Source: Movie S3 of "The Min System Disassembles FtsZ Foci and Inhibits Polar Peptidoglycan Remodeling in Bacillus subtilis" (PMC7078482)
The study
The authors grow the rod-shaped bacterium B. subtilis in a microfluidic device and use fluorescence microscopy to measure growth, cell division and the behaviour of the division protein FtsZ, in wild type and in a mutant lacking MinD, the membrane-associated activator of the FtsZ inhibitor MinC.

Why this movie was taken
It shows growth of the minD mutant (strain DK5155, transposon insertion in minD), for comparison with a matching wild-type movie. Cells are trapped in narrow channels (1.0 to 1.6 µm wide, 1.0 µm high) that confine growth to one dimension, and fed with flowing LB medium at 37°C. Red (false colour) is constitutively expressed mCherry filling the cytoplasm; the authors score a division by a local drop in this signal along the channel. The strain also carries mNeongreen-FtsZ, not displayed here. Single panel with several horizontal channels; 200 frames, one every 2 min, over 400 min. The authors analysed steady-state growth, 3 to 21 h after inoculation; the clock time of the first frame is not given. No scale bar.

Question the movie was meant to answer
How do cells without MinD grow and divide over several generations, and what are the sizes and fates of the cells produced?

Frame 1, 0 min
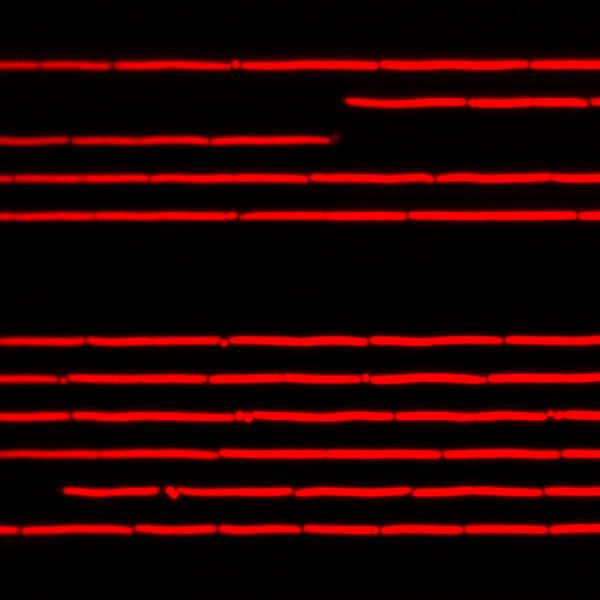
In *B. subtilis*, FtsZ polymerises into a ring that recruits the wall-building machinery, and a septum then cuts the rod in two. MinC inhibits FtsZ assembly; MinD holds MinC on the membrane and activates it, and in other work the pair concentrates at new septa and poles, where it stops the machinery from firing again. Without MinD, rings can persist or form near poles, so a division there should pinch off a minicell, which typically lacks a chromosome and cannot multiply. The movie asks how losing this control affects growth, division placement and the fate of the products.

The population already carries the mutant signature. Most cells are long rods, end to end, with continuous cytoplasmic mCherry broken at completed divisions; fainter notches inside some rods are probably septa still closing or just closed. Tiny round bodies sit at several junctions, sometimes as a pair. They hold mCherry, so they are sealed compartments of cytoplasm, most likely minicells cut from neighbouring poles, though their births precede this frame. Many junctions have none, and one lineage, in the last channel, consists of shorter, more even rods, so polar division is frequent but not obligatory. Growth rate cannot be judged from one frame.

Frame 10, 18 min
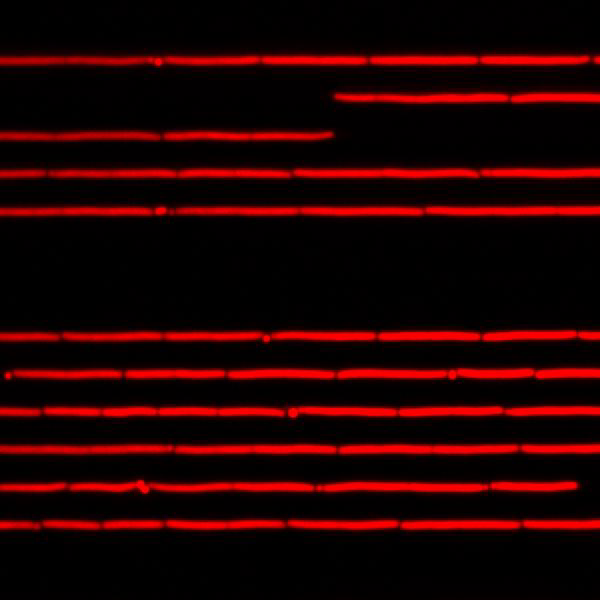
The full-length cells are growing fast and dividing mostly at or near mid-cell, so losing MinD does not stop medial division. Families of rods whose boundaries can be followed lengthen about 1.5-fold in 18 min, a doubling time near 30 min, and push their neighbours along the channels. One rod flanked by minicells splits near its middle between 8 and 12 min. Another long rod becomes four near-equal cells, probably because several septa between segregated chromosomes close in quick succession.

The minicells show no comparable elongation and are carried along passively. Polar septation continues: a body at one rod's end has become a separate minicell, while thin slices now appear at other junctions, probably new polar septa beside older division sites. One pair looks like a single body by 16 min, through loss or overlap in depth.

The short rods in the last channel have mostly lengthened, so I now read them as recently divided cells rather than a distinct lineage.

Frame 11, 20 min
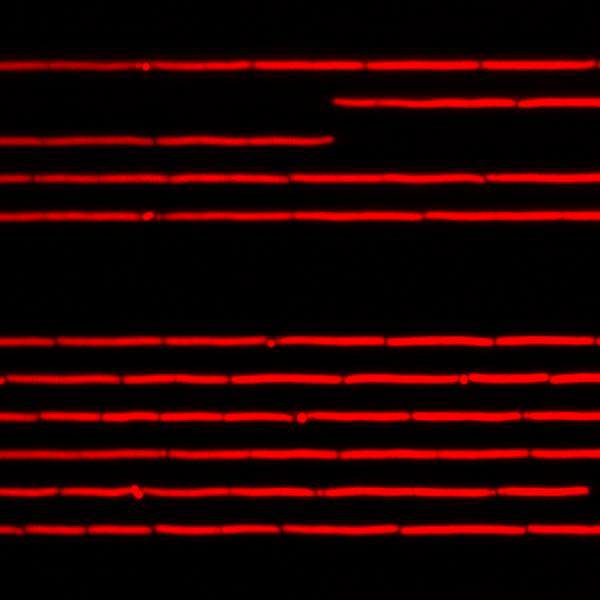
The full-length cells keep elongating steadily. Rods whose two ends can be followed lengthen about 4% in 2 min, in line with the roughly 30 min doubling time. Wall synthesis along the rods pushes whole files of cells outward, and one minicell is almost carried out of view. The round minicells ride between their neighbours without measurable growth, though 2 min is too short to prove they are inert.

No new mid-cell division is clear. The shallow mCherry notches inside several long rods persist, probably septa still closing or sister cells sealed but not yet pulled apart. At the pole of a rod in the second-to-last channel, the thin slice noted earlier now looks more like a tiny separate compartment beside the junction, which supports the reading of polar septation next to an older division site. It holds little cytoplasm and sits near the resolution limit, so its separation is tentative.

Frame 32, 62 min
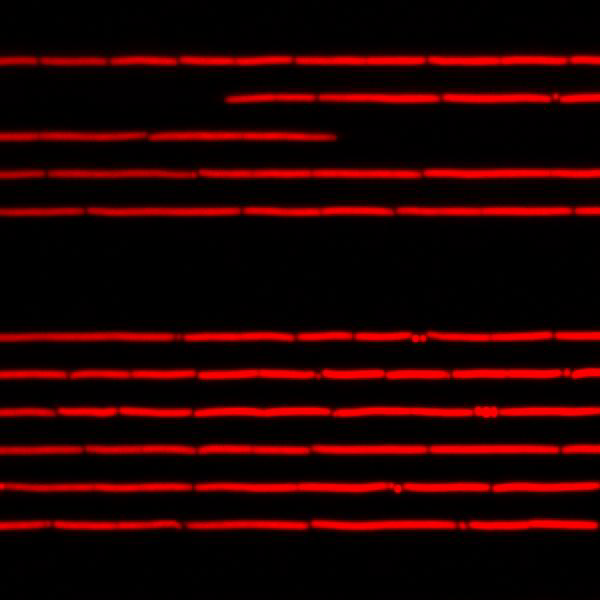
The *minD* cells keep making minicells at poles left by earlier divisions, beside minicells already there. In one lineage a lone minicell gains smaller compartments on both sides between 28 and 40 min, and three now sit in a row, so both flanking rods have probably cut at their poles. In another, the rod beside a single minicell divides near its middle by 48 min, while a slice appears at its pole and becomes a second minicell by 56 min. Medial and polar septation thus occur in one rod within a similar period, as expected if poles are no longer protected from FtsZ.

The tentative compartment noted at 20 min was real: it is a distinct minicell by 28 min.

That rod grew about 1.8-fold in 28 min, yet its original minicell shows no clear growth over 42 min, strengthening the case that minicells are inert. Growing rods push minicells along; one left at a file's end is gone by 40 min, probably washed away.

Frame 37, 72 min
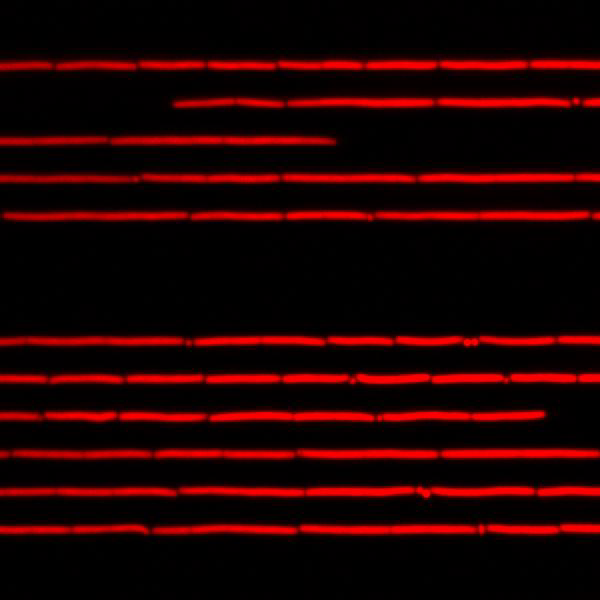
The *minD* population sheds minicells from its files while fresh polar divisions replace them. The triplet and the cells beyond it are gone by 72 min, after a gap opens on the triplet's outer side at 70 min. Another file loses a minicell and the rod beyond it by 66 min. Flow probably pulls cells away where completed septa leave them unattached. A third file breaks at a junction with no visible minicell, so washout is not minicell-specific; but minicells that neither grow nor divide cannot refill a channel, whereas rods do.

Rods lengthen about 1.2-fold in 10 min, near the earlier rate, and several notched rods separate at mid-cell. Thin polar slices become small minicells at two junctions that had none at 62 min, and one single minicell gains a second beside it. Medial and polar septation therefore still run in parallel.

One older pair tilts briefly at 68 min and realigns with no clear growth, as expected of separate, inert bodies.

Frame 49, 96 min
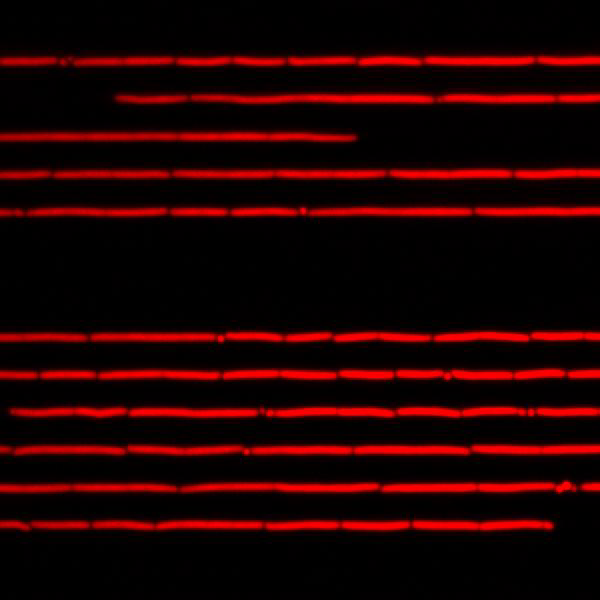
The *minD* population balances loss of minicells against new polar divisions. In the file just below the empty channels, an older minicell pair breaks up: by 84 min the outer rod and one minicell are gone, and the other sits alone beyond a gap, gone by 92 min. Two other files shed minicells with the rods beyond them, so flow probably takes whatever is no longer attached.

Several junctions bare at 72 min gain minicells, and one acquires a body by about 88 min and a second by 96 min. In the second-to-last file, a rod drifts off the older pair and returns, with a small third body now between them, probably cut from its pole. That pair shows no clear growth.

Well-bounded rods or families lengthen about 1.5-fold in 24 min, and some split near mid-cell. Their doubling time is now about 37 to 41 min, a little slower than the 30 to 35 min of the first hour. Medial septation and elongation thus sustain the lineages, while polar septa divert a little cytoplasm into apparently non-growing compartments.

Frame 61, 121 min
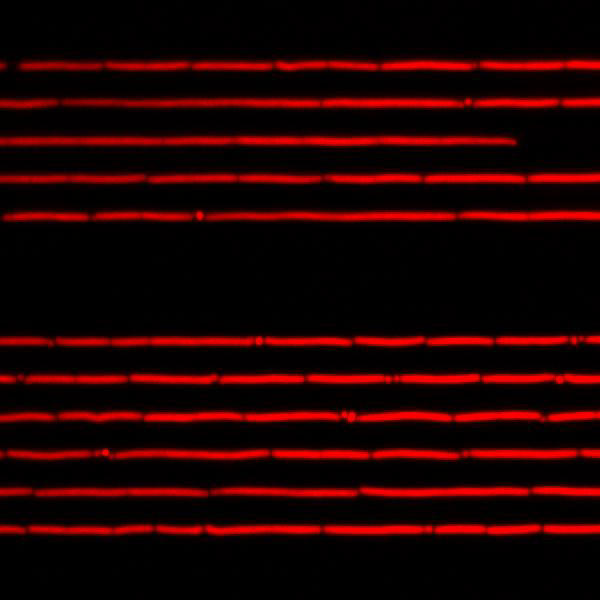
The *minD* files keep cutting at both kinds of site. At one bare junction a polar slice appears by 105 min and becomes a minicell by 113 min, with a second body beside it by 121 min; the rod beyond the junction separates near its middle at about 109 min. Another bare junction shows two thin slices by 113 min, probably one cut from each flanking pole, so both sides of an old division site can be re-used.

Growth and washout sort the products. The cluster of three bodies in the second-to-last file is pushed out by 105 min. In another file, a minicell pair loses its outer rod and one body by 105 min; the other body is out of view by 109 min, and by 113 min the rod behind it has gone too. A file with a free end still lengthens about 1.5-fold in 25 min, supporting a doubling time near 40 min, while minicells retained at several junctions show no clear growth. Shallow notches persist in that file, so its cells may remain linked after septation or be slow to close.

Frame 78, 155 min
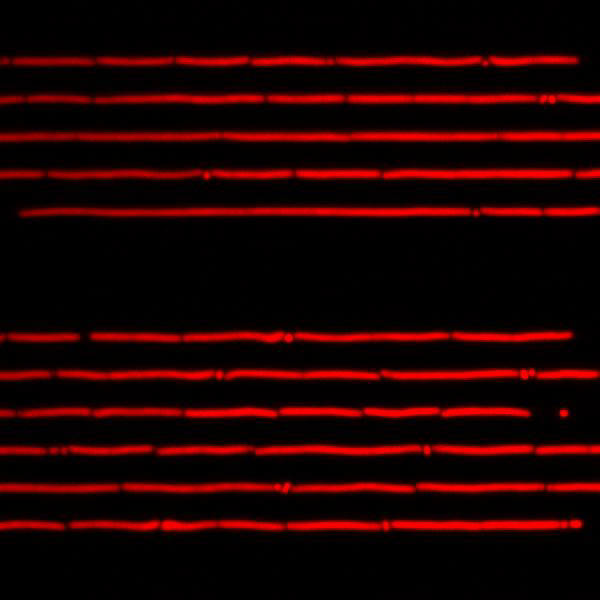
The *minD* rods keep growing even where medial division leaves no clear mark. In the file just above the empty channels, a minicell and the cells beyond it detach by 133 min and are gone by 137 min. The stretch behind them lengthens about 1.8-fold over 34 min, a doubling time near 40 min, with no clear mCherry break inside it. Meanwhile a slice at the junction on its inner side becomes a distinct minicell by about 142 to 154 min. A companion recording of this field with labelled FtsZ shows a bright ring on the neighbouring rod's side of that junction beforehand, so the minicell was probably cut from the neighbour. The same recording shows FtsZ rings standing inside the unbroken stretch, so the division machinery has not deserted it; its medial septa may be slow, or closed but hidden between tightly joined sisters.

Elsewhere, two bare junctions acquire minicell pairs by 149–155 min, and one single minicell gains a neighbour by 133 min. Some of these bodies begin as thin slices and then round up, probably as the new septal wall is remodelled.

A cluster of three bodies loses two of them with the outer rods by 149 min; the last floats free by 155 min. Retained minicells still show no sustained elongation.

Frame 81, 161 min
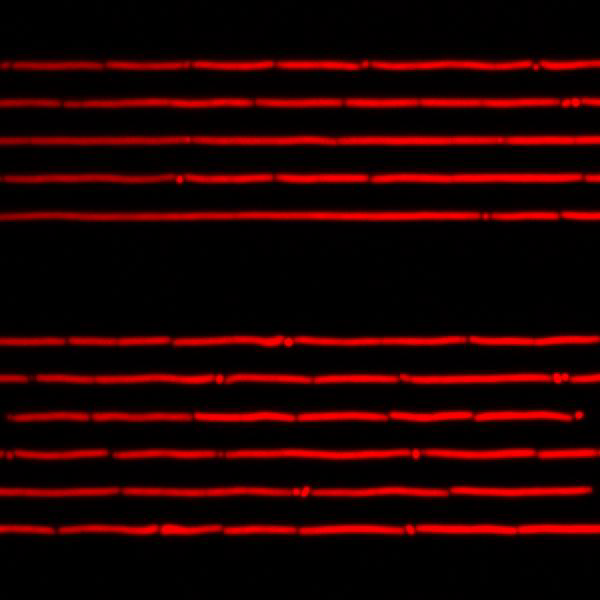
The *minD* rods are overtaking a minicell that cannot follow them. The body floating free at 155 min barely drifts outward and stays the same size, while the file behind it elongates until its end rod almost touches the minicell at 161 min. Flow is therefore not always strong enough to clear a detached minicell, so I gave it too large a part earlier; pushing by growing rods must matter too. With both ends in view from 157 min, that file lengthens about 7% in 4 min, again a doubling time near 40 min.

Two notched rods now show clear breaks near mid-cell, one of them flanked by polar bodies at both ends, so polar division need not block a later medial one. A small body is also emerging at a pole in the same file as the other medial break, probably a new minicell. The long stretch above the empty channels still elongates without a visible break.

In the second-to-last file, the outer rod is lost at a junction lacking a clear minicell.

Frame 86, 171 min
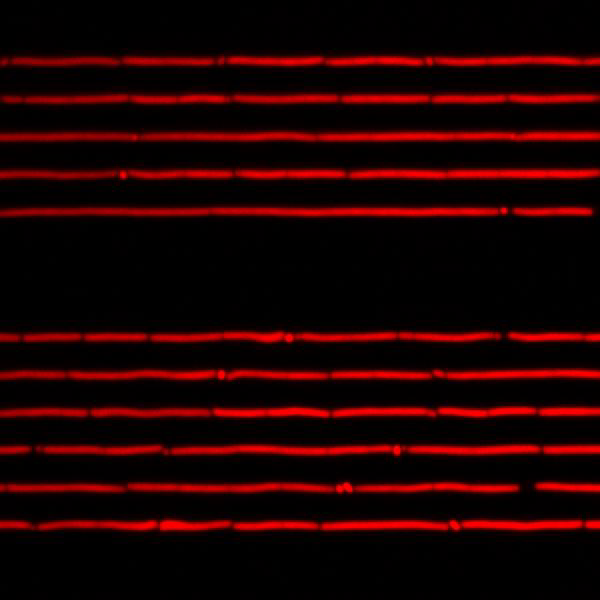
The *minD* rods supply all the visible growth, and the minicells leave passively. The stray minicell vanishes by 163 min, just after the elongating end rod reached it, consistent with being pushed into the stronger flow outside, though one 2 min step cannot separate pushing from flow. Elsewhere a pair loses one body and the rod beyond it by 163 min; the survivor rides outward on the end rod's pole. Another pair goes with its outer cells by 165 min.

Rods lengthen about 1.2-fold in 10 min, matching the 40 min doubling time, and several notches deepen into medial breaks, two in the file just below the empty channels. A small slice also appears at an old junction two files further on, probably a new polar septum.

The long stretch above the empty channels still lacks a clear break. In the second-to-last file, a rod drifts off its minicell pair by 167 min and returns by 171 min, so a gap need not lead to loss.

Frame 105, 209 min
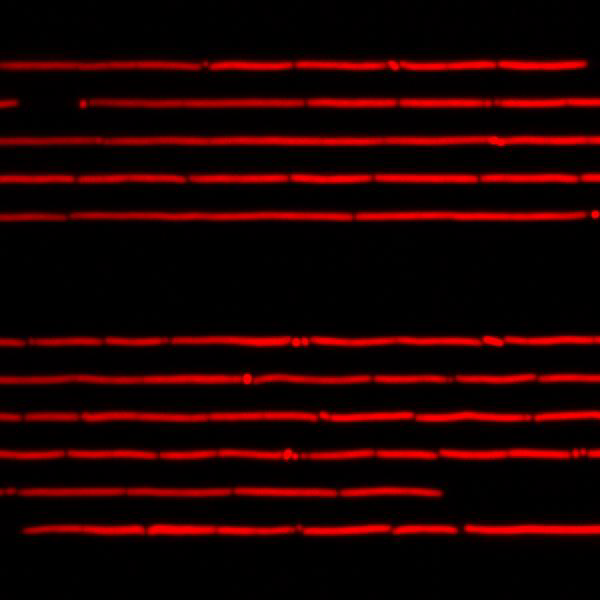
The *minD* filament above the empty channels breaks late rather than never. A shallow notch already present at 171 min deepens into a clear break by about 189 min, and a second break splits the stretch beyond it near its middle by 203 min. That stretch lengthens about 1.8-fold in 38 min, so it keeps growing, though somewhat more slowly than most files. A companion recording of this field with labelled FtsZ shows rings at both sites for at least 35 min before the breaks, so medial division had been under way well before mCherry revealed it. The resulting pieces are still about three times longer than most rods and hold further FtsZ rings, so they may be chains with tightly closed septa hidden inside them.

Polar septation continues. Several single minicells and bare junctions gain bodies, including a new pair in the third-to-last file by 197 min. Just below the empty channels, a small compartment cut beside a recent medial break is rod-shaped, and may lengthen slightly from 183 to 209 min, far less than its neighbours. I would therefore not call every small product inert.

In the second-to-last file, one body of the old pair and its outer cells are gone by 189 min; the survivor stays round near the end rod and is gone by 209 min.

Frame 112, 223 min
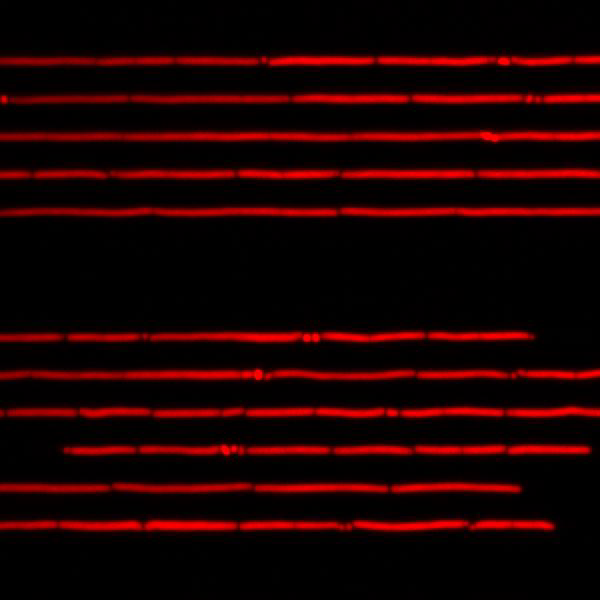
The *minD* rods turn old poles into clusters of minicells by cutting on both sides of the same junction. Two files below the empty channels, a lone minicell gains a slice on its inner side by about 217 min and another on its outer side by 223 min, probably one from each flanking rod. Two files further on, a third body separates beside an older pair, and near the outer end of the second file thin slices become distinct minicells.

Most well-bounded rods lengthen about 1.25- to 1.3-fold in 14 min, so frequent polar septation does not stop elongation, though these frames alone cannot show whether it slows it. Rods in the second-to-last file grow this much without a clear medial break, while shallow notches show near the middle of the long cells above the empty channels, probably septa forming.

The small rod-shaped product grows little if at all before it leaves with its outer neighbours by 221 min, so whether it could divide remains unanswered. In the second file, a terminal minicell is carried outward on its growing neighbour's pole.

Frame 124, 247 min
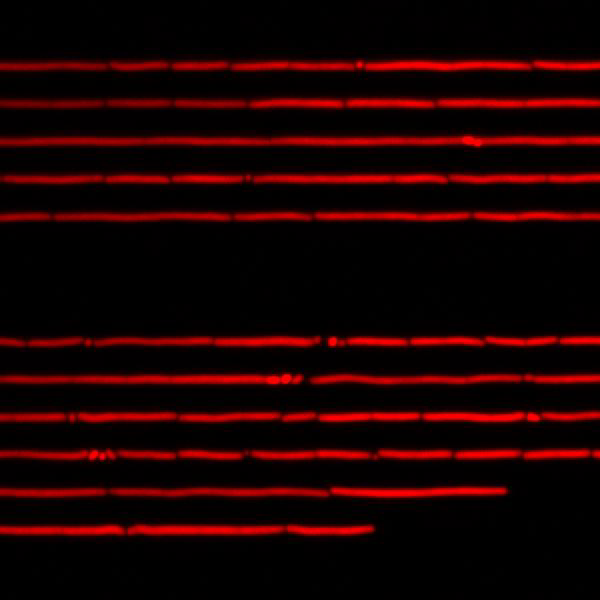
The *minD* rods show that off-centre division need not yield an inert product. A short rod in the third file below the empty channels, cut near one end of a longer cell, lengthens about 1.5-fold in 24 min, like its neighbours. It probably inherited a chromosome, whereas the round minicells show no sustained growth.

Notches in the long cells above the empty channels become clear breaks by 247 min, supporting my reading of septa forming. One further break leaves sisters of about two-thirds and one-third, perhaps between segregated chromosomes.

Polar septation continues. The slices flanking the lone minicell are now distinct minicells, and bare junctions in several files gain small bodies by 235–247 min.

Growth is less uniform than I implied: many stretches lengthen about 1.4- to 1.6-fold, but the new end rod in the second-to-last file only about 1.3-fold.

The last file breaks at a recent medial division between 239 and 243 min, losing several rods and two sets of minicells together.

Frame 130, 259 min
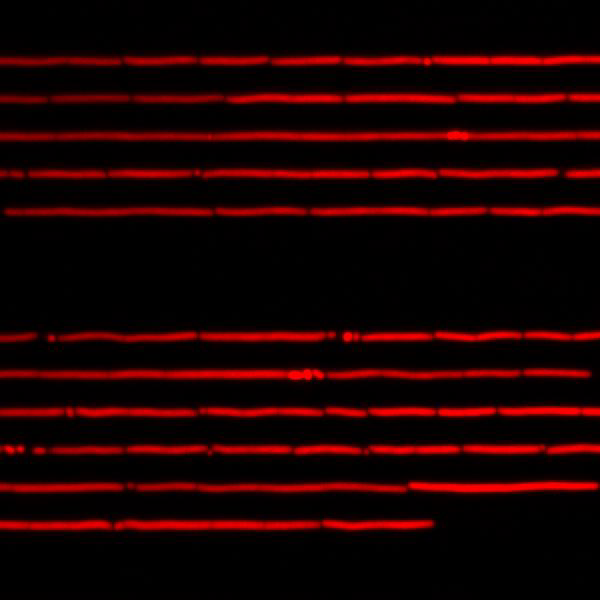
The *minD* cells still divide on time in most files, but one long rod is falling behind. The end rod in the second-to-last file lengthens only about 8% in 12 min and stays unbroken, while the stretch behind it gains over 20%. Its strong mCherry signal may reflect reduced dilution, though the cause of its slow growth is unknown. Stretches above the empty channels also gain less, about 1.1- to 1.2-fold.

Elsewhere, notches present at 247 min become clear breaks, some near mid-cell and others about a quarter of the way along long rods, probably between segregated chromosomes. The short off-centre product lengthens another 1.3-fold, so it is a viable cell.

Polar septation adds small bodies at a bare junction in the second-to-last file and one in the file above it. In the file just below the empty channels, rod growth pushes two minicell groups in opposite directions. Two other files lose minicells together with their outer rods.

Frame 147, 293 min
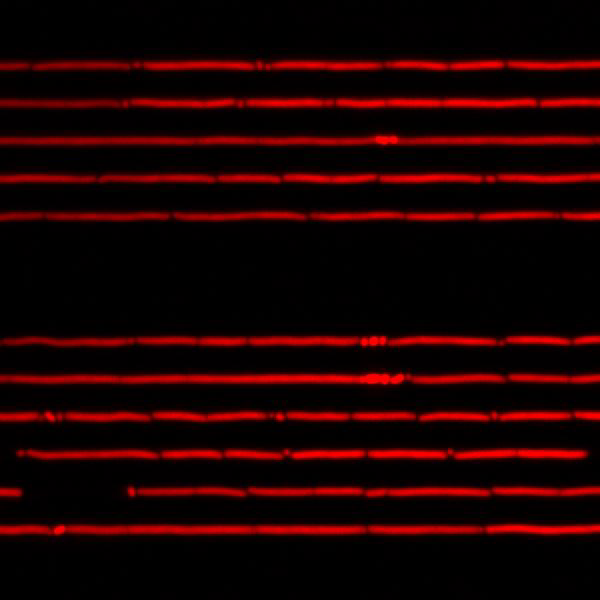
The *minD* rods sustain growth in most files even where mCherry shows no clear medial break. In the third file from the top, the stretch between an old junction and a minicell pair lengthens about 1.45-fold by 281 min, while the pair stays compact. In the last file, the stretch beyond the minicell doubles in 34 min, and the end rod grows as fast. The file just above the empty channels lags: its rods lengthen only about 1.2- to 1.3-fold from 271 to 293 min, a doubling time near 70 min.

The slow, bright end rod never divides in view. The file behind it lengthens about 1.5-fold and pushes it out by 287 min, so growing neighbours can remove a laggard too. Further inward in that file, a rod dies: between 269 and 271 min it shortens by about a tenth and its mCherry brightens, and by 277 min the whole rod has vanished within one frame while the cells on both sides stay in place. It probably lost turgor and then lysed, releasing its cytoplasm; nothing here shows the trigger. The minicell at its edge stays with its neighbouring rod.

Polar septation continues: the top file gains paired slices, and the third file below the empty channels a minicell. In the file above that, a minicell cluster splits from 271 min and rejoins by 287 min.

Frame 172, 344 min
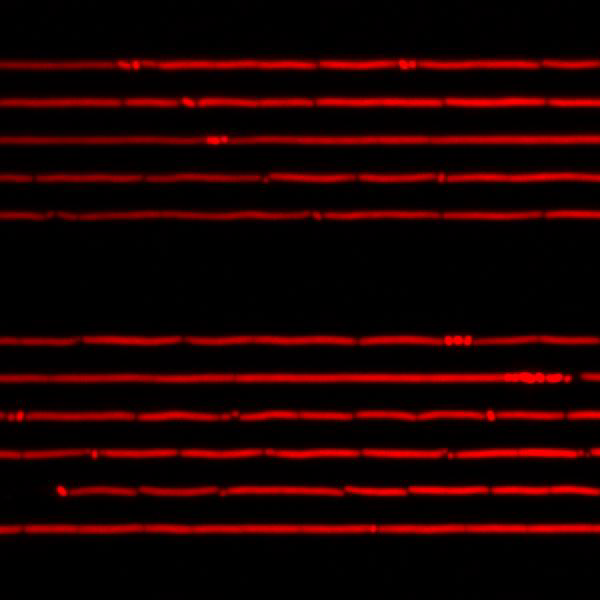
The *minD* rods go on cutting minicells at poles already crowded with them. In the second file below the empty channels, thin slices join the cluster's inner side and a small body becomes distinct at its outer end, so the row lengthens about 1.5-fold by adding members. The triplet in the file above adds none and barely changes size in 51 min, strong evidence that minicells do not grow, while its outer rod lengthens about 1.4-fold by 318 min.

A short rod-shaped product in the second-to-last file lengthens about 1.4-fold by 333 min, mostly before 305 min, and then gains little while the stretch behind it doubles and pushes it out by 344 min. It may lack a complete chromosome.

Growth is now very uneven. In the top file, the stretch between two minicell groups doubles, but in the file just above the empty channels the rod beyond a small polar body lengthens only about 1.35-fold in 51 min, a doubling time over 100 min, without a clear medial break. Its neighbour is nearly as slow.

Several files lose end cells, one at a bare junction by 302 min, then regrow. Tight channels may hide closed septa, so apparent filament lengths are upper limits.

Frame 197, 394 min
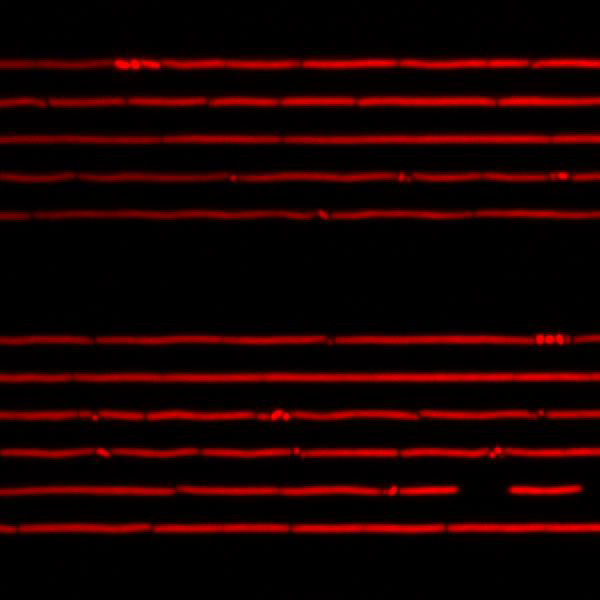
The *minD* rods keep growth going in most files and clear their own minicells. The large cluster in the second file below the empty channels is pushed out by 370 min, and the triplet in the third file leaves in the opposite direction by 378 min. In the second-to-last file, both ends are visible at 370 and 378 min, and it lengthens about 1.15-fold, again a doubling time near 40 min. By contrast, the slow rod just above the empty channels lengthens only about 1.2-fold in 50 min and a long rod in the fourth file about as little, neither with a clear new break, so some cells have lost most of their growth for an unknown reason.

Polar septation replaces part of what is lost: bare junctions gain bodies in several files, and one small body becomes a cluster by 394 min. The triplet just below the empty channels has three members of unchanged size after about 100 min. A thin slice now sits on its outer side, so that junction is not exhausted, as its stability had suggested.

Medial division also catches up. The long unbroken stretch in the third file shows clear breaks by 394 min, so it was delayed or its septa were hidden. In the second-to-last file, two outer rods and a minicell drift off from about 389 min, and by 394 min a gap separates the two rods; both remain intact, so they slid apart.

